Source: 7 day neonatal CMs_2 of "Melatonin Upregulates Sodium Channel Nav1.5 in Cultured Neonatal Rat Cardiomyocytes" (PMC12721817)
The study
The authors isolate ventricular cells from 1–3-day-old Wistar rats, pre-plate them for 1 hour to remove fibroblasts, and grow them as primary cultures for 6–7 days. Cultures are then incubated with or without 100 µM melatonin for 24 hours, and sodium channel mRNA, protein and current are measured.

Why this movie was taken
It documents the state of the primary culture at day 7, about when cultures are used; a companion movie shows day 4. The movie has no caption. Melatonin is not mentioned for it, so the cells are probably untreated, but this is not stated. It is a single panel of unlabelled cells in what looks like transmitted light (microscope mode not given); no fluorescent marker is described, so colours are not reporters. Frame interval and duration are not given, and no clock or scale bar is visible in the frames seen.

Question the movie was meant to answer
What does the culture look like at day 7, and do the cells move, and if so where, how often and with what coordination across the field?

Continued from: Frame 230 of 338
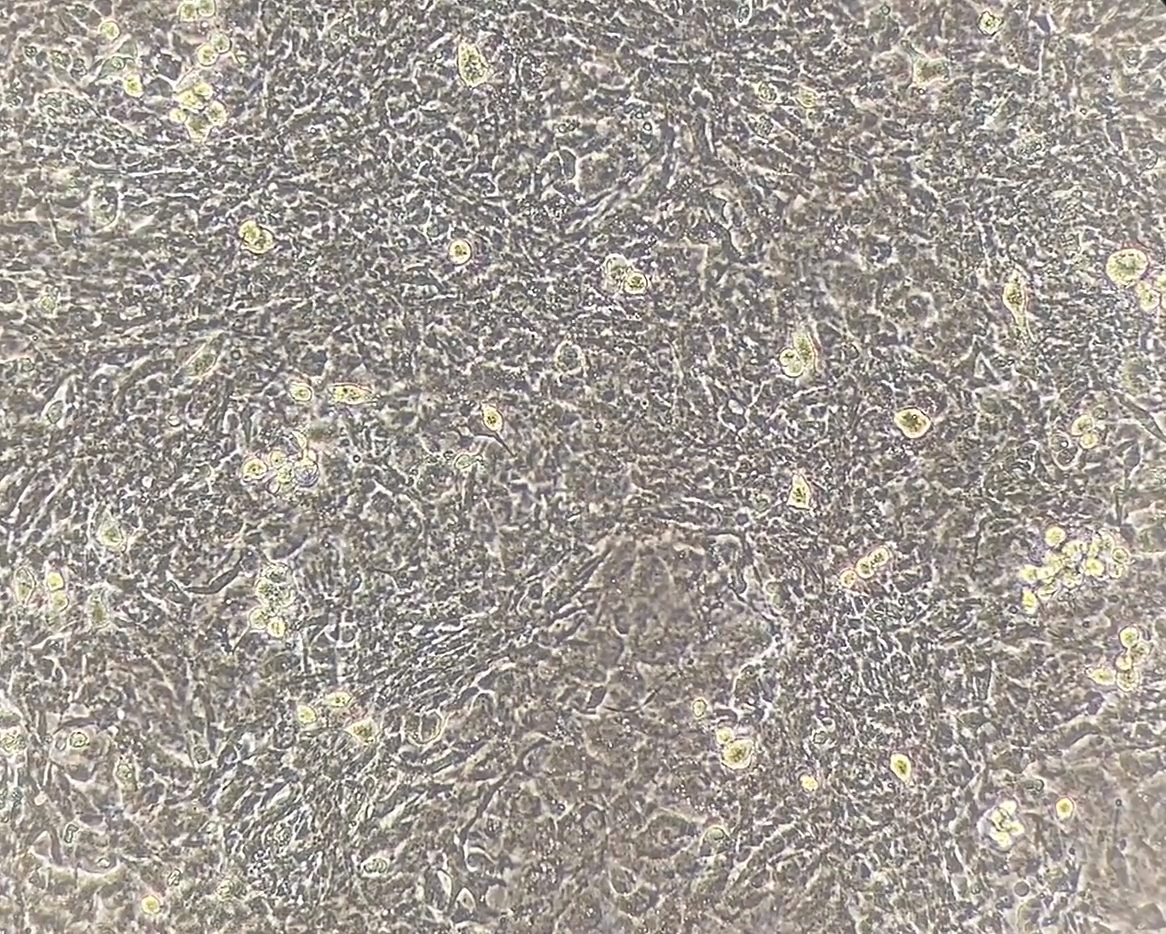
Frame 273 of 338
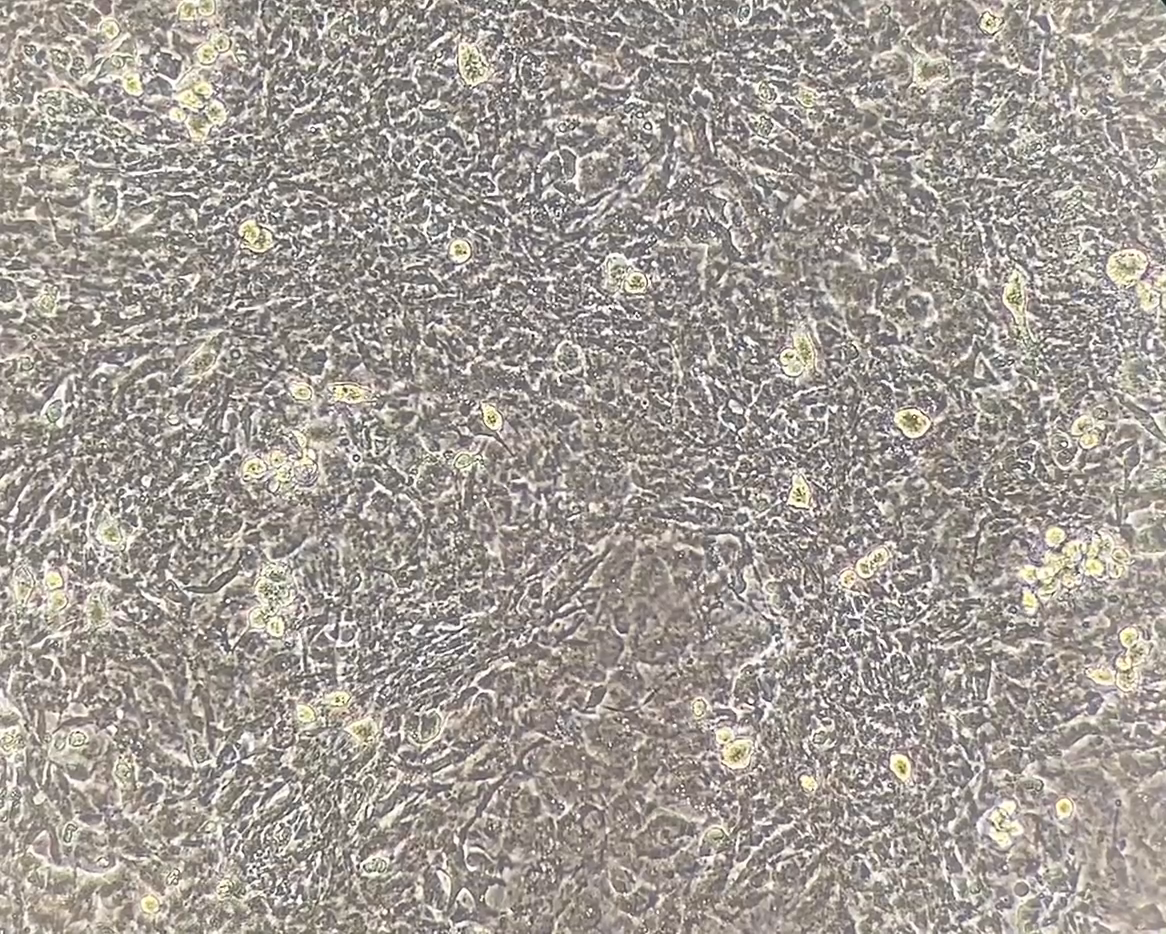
The sheet remains in diastole. The bundles and the dense patch beside the three-cell chain keep their spacing, small shifts are shared by the whole field, and no cell visibly migrates, divides or detaches.

How long a myocyte rests depends on the balance of its currents. The inward-rectifier potassium current holds the membrane negative, while inward currents, including the pacemaker current, and spontaneous calcium release push it toward threshold. Cultured neonatal rat monolayers lose much of that potassium current: their membrane rests near −61 mV rather than −80 mV or below, and most beat on their own (PMC3596330). Coupled myofibroblasts or similar cells can add to the depolarisation and inactivate part of the sodium current (PMC7113375).

This culture has beaten once, so at least some of its cells reach threshold and the rest can follow; it is paced slowly rather than inexcitable. A fairly negative membrane with weak pacemaker drive, or a cool dish, could both give such a wait. The frames cannot separate them or report how many sodium channels are available.

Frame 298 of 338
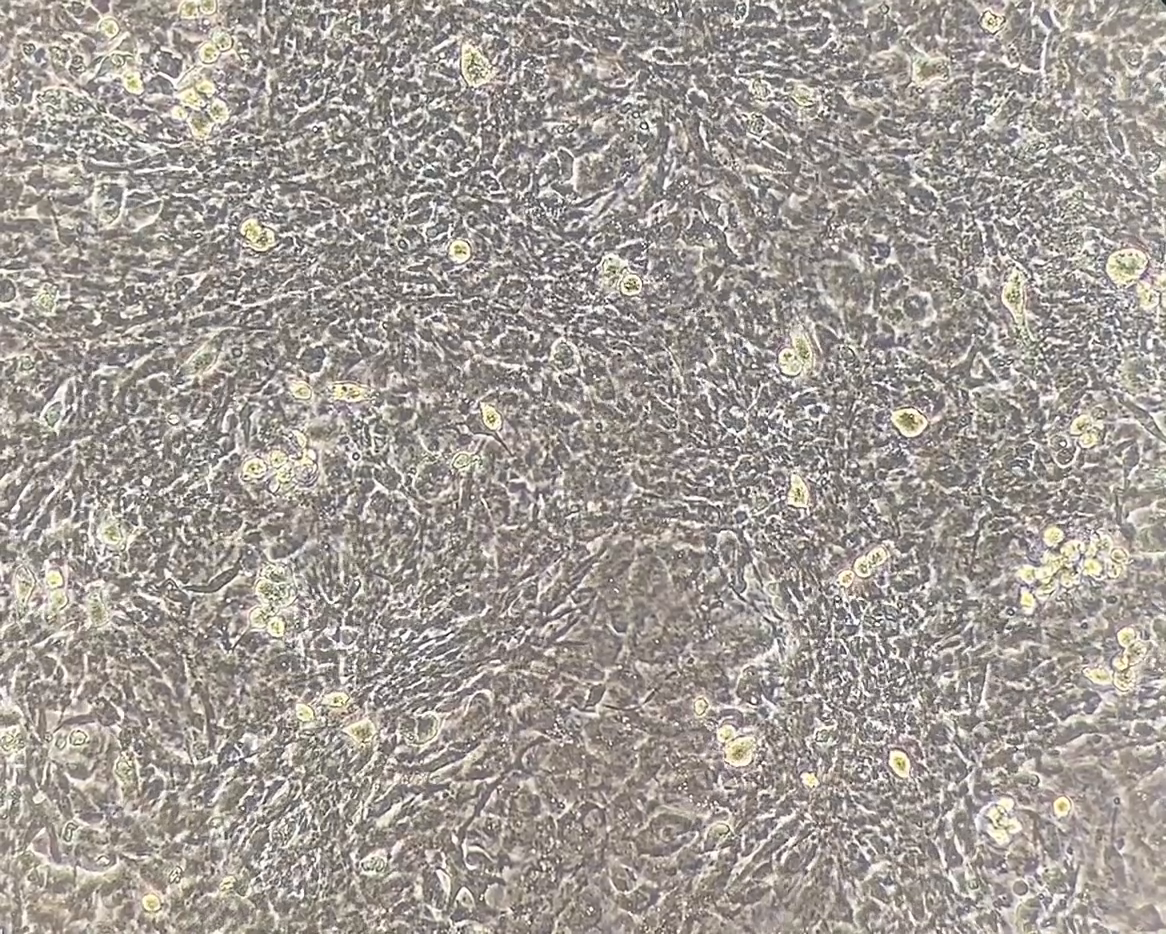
The sheet contracts for a second time. It holds still until about frame 291, starts to shorten at frame 292, is more than halfway by frame 294 and has reached about 94% of its peak pull by frame 298. Cells again slide toward the dense patch beside the three-cell chain, into the aligned bundle across the smoother area and toward several foci elsewhere, while zones between are stretched. The smoother area again barely moves.

The pattern of pull is almost identical to that of the beat near frame 40, and the dense patch again leads most other regions by a fraction of a frame to one frame. Such repetition rules out camera tilt, focus or compression as the cause and suggests that the same coupled myocytes were excited in much the same order, with fixed mechanical partners. Probably a depolarisation spread through gap junctions and the calcium it released shortened their myofibrils.

The rounded riders move less than the strongest parts of the sheet, and both the paired riders near the centre and the single one nearby shift. The two onsets lie about 253 frames apart, or 8.4 seconds at 30 frames per second: about 7 beats per minute, far slower than is usual for these cells.

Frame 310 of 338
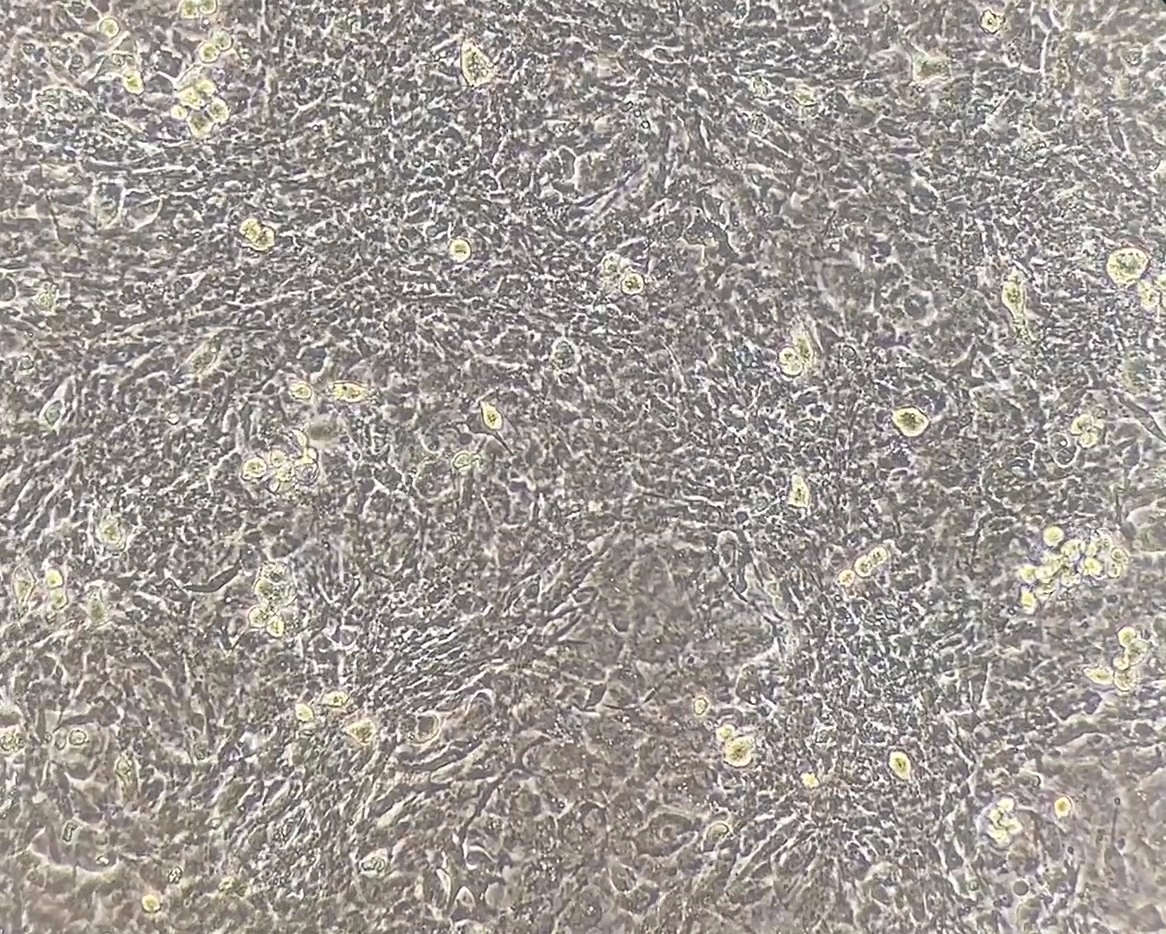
The sheet reaches peak contraction and begins to relax. The cells hold near full shortening around frames 300–303, then slide back along the paths they came in by, and by frame 310 about a fifth of the pull is released. The centre of the culture gives way first, while the dense patch beside the three-cell chain and the bundle across the smoother area hold longer, as they did in the first beat.

In neonatal rat myocytes generally, SERCA and the sodium-calcium exchanger clear the calcium, cross-bridges detach, and elastic recoil from the cells' own filaments, neighbours and anchorage re-lengthens them. The rounded peak suggests that calcium stays high for some time before clearance wins.

At ordinary video rates the rise from frame 292 to the peak would last about 0.3 seconds, matching the first beat. The match in size as well as timing suggests that each beat recruits the same myocytes and releases a similar amount of calcium, although calcium is not measured here.

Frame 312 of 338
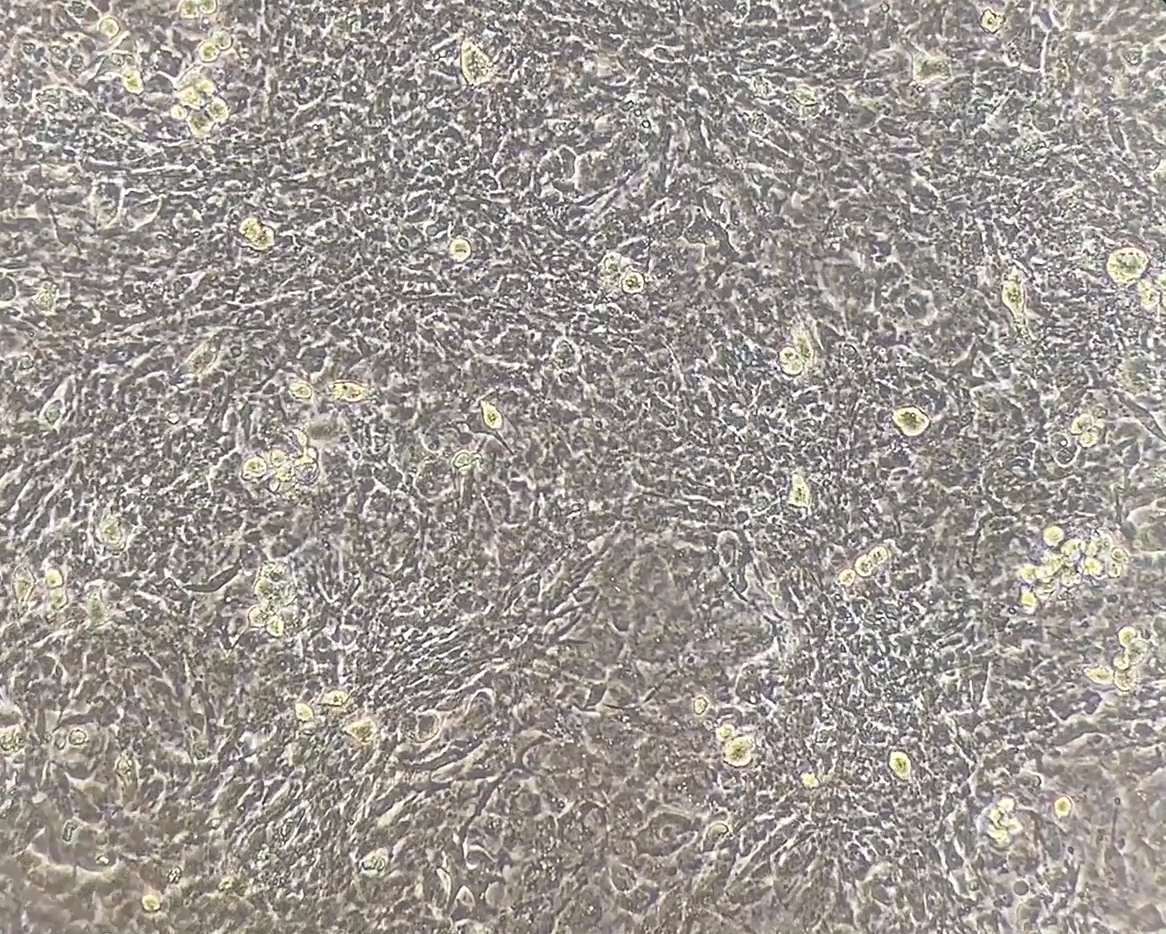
The sheet is still re-lengthening, and quickly: in these two frames it gives back about 8% of the peak pull, leaving about 70%. The cells in the dense patch beside the three-cell chain and along the aligned bundle slide outward a little, and the centre of the culture relaxes fastest. The riders hardly show it because they follow the sheet only weakly.

This is the steep part of relaxation, in which cross-bridges are probably detaching as calcium falls and the zones stretched during the beat help to pull the shortened cells out again. The myocytes are therefore well short of rest. At ordinary video rates the step lasts less than a tenth of a second, so it says nothing about rhythm.

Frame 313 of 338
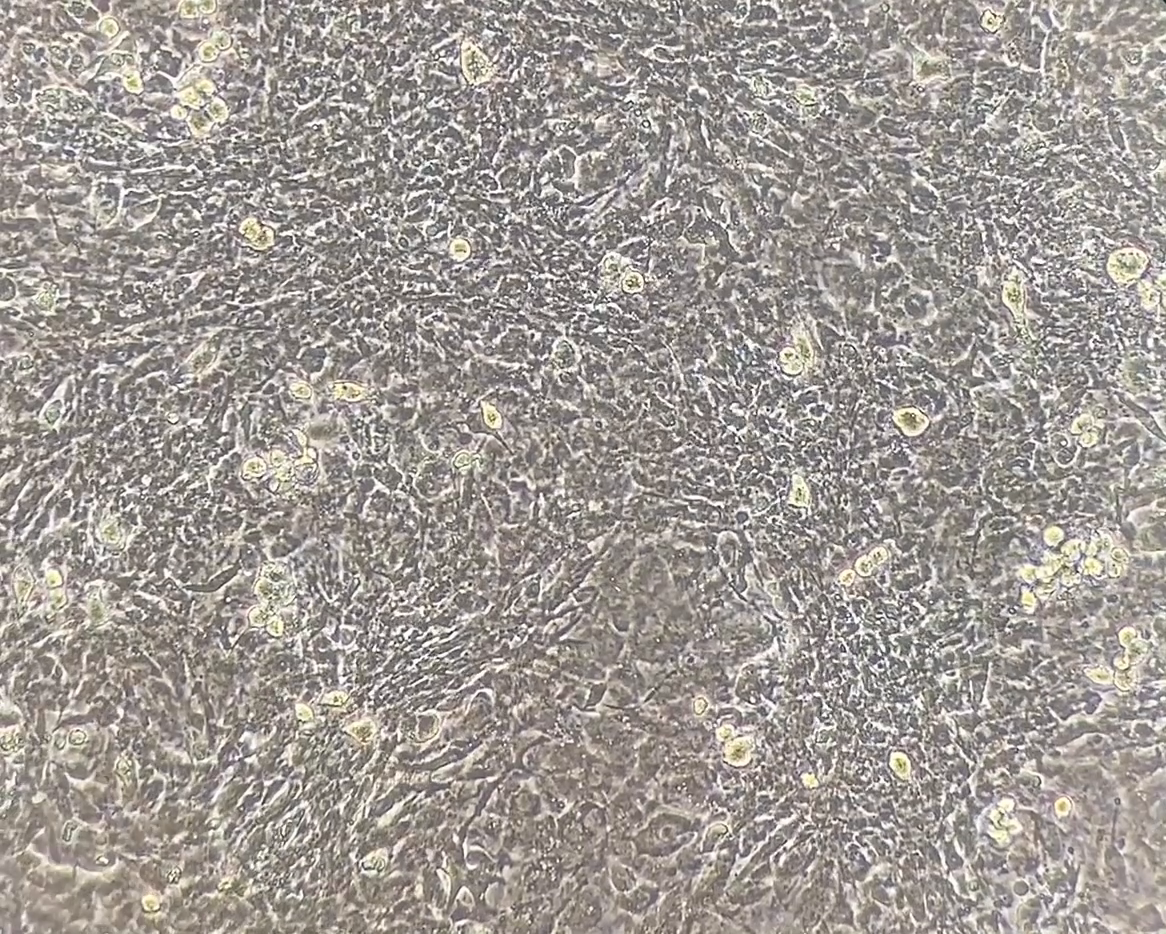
The sheet continues to relax, giving back about another 3% of its peak pull in this single frame and leaving about two thirds. The change is too small to see cell by cell, but it continues the recoil of the preceding frames in the same directions, away from the contraction foci. No new shortening begins.

At ordinary video rates one frame is about 0.03 seconds. The myocytes still carry much of their active shortening, with calcium probably falling but not yet at its diastolic level; neither calcium nor voltage is measured here. This early, smooth part of relaxation matches the first beat at the same interval after its peak.

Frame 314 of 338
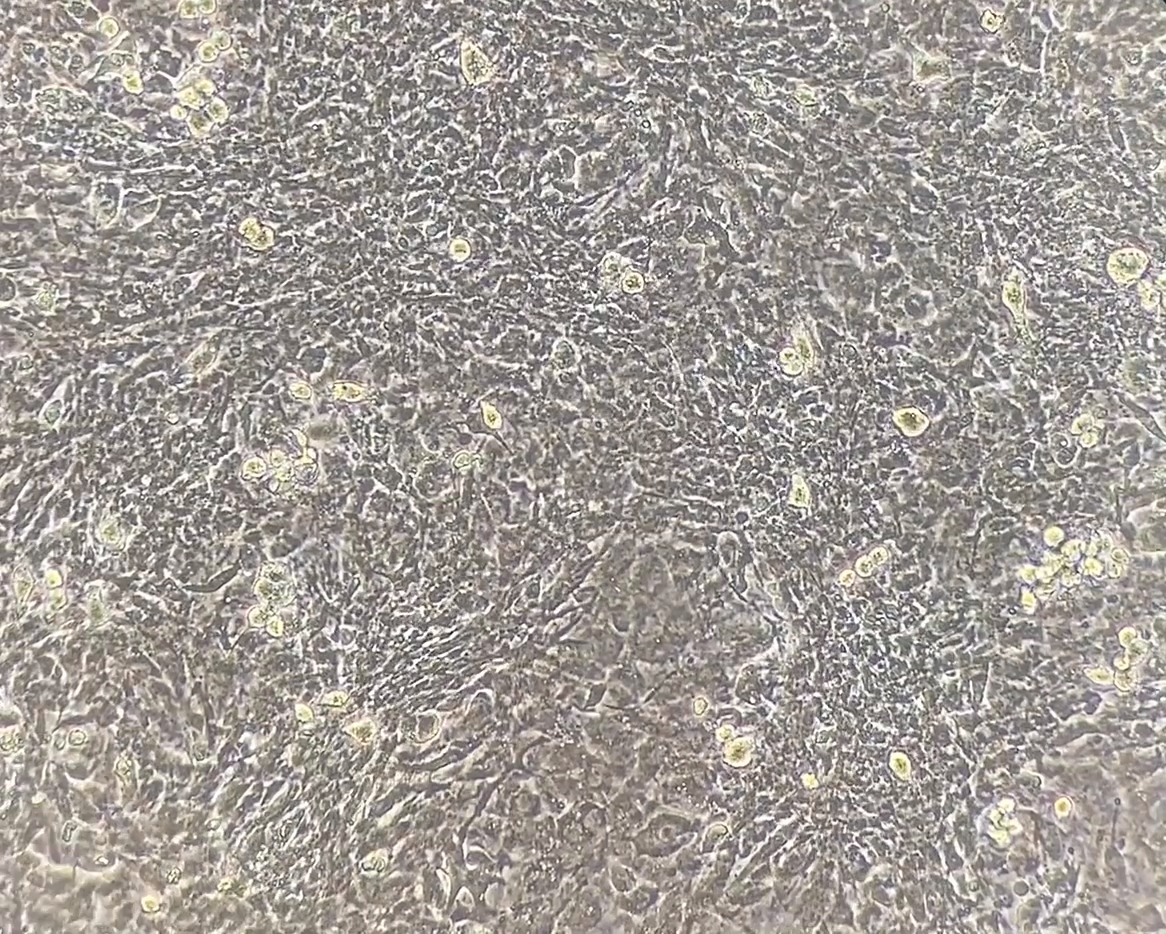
The sheet gives back about another 3% of its peak pull and stands at just over 60% of it. The recoil keeps the same directions as before, and the centre of the culture remains ahead of the dense patch beside the three-cell chain and of the aligned bundle. The riders and the slender dark cell between the clusters barely move, as they lie away from the strongest foci.

The uneven pace probably reflects mechanics as much as calcium: regions that were stretched spring back against their neighbours, while strongly contracted bundles release last. The myocytes are not yet at resting length, and whether their membrane has repolarised, freeing sodium channels for another beat, cannot be read from motion.

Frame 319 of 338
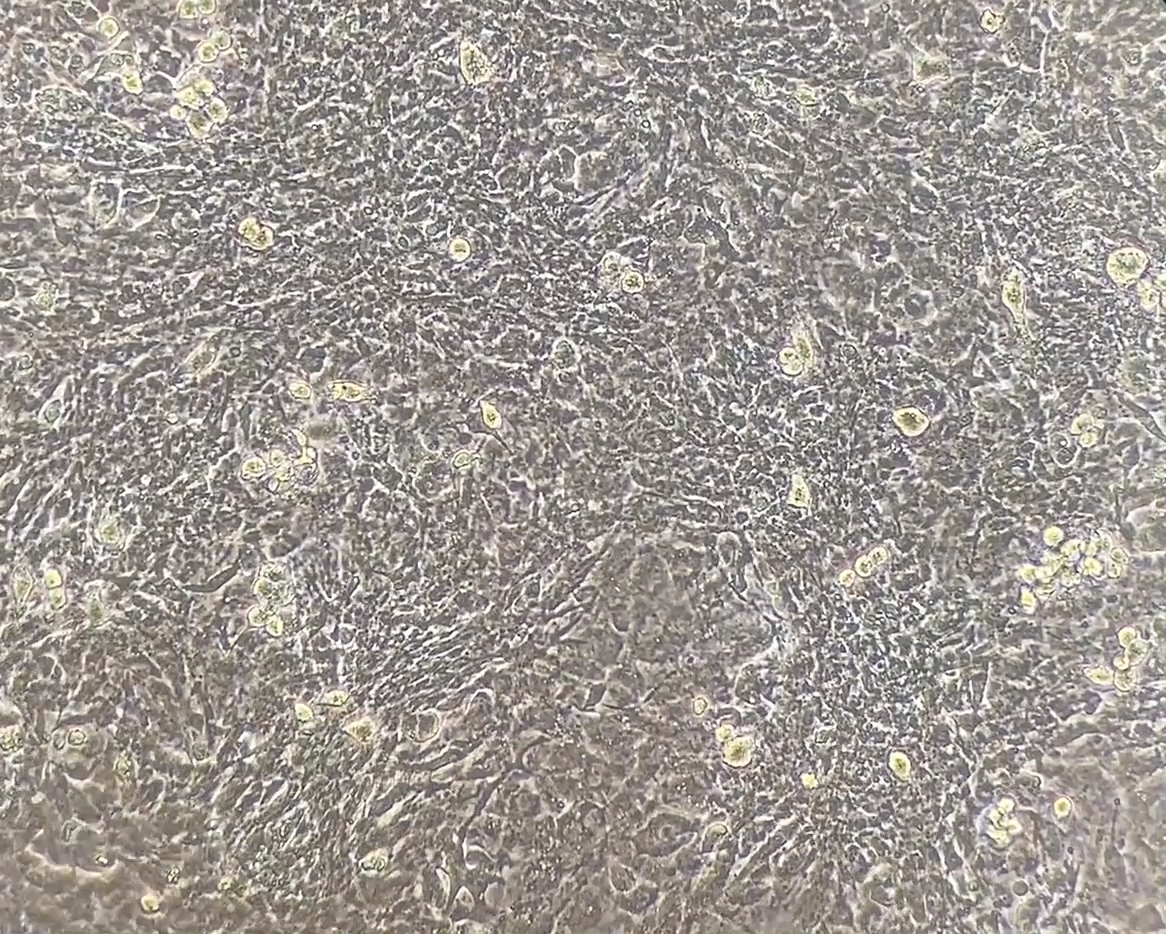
The sheet's relaxation slows to a shoulder. Over these five frames the cells give back only about 6% of their peak pull, ending near 57%, after losing about 3% per frame just before. The dense patch beside the three-cell chain almost stalls. No new contraction begins, and the dimming at the edge of the field is illumination.

The first beat showed the same shoulder at the same interval after its peak, so it belongs to how this sheet relaxes. It might mark a second, slower phase of calcium removal, a small late release from the sarcoplasmic reticulum, or load passing between regions that relax at different speeds. Motion alone does not tell which.

At ordinary video rates about 0.9 seconds have passed since this beat began near frame 292, and more than half of the shortening remains, so the myocytes are still in a slow twitch rather than in diastole.

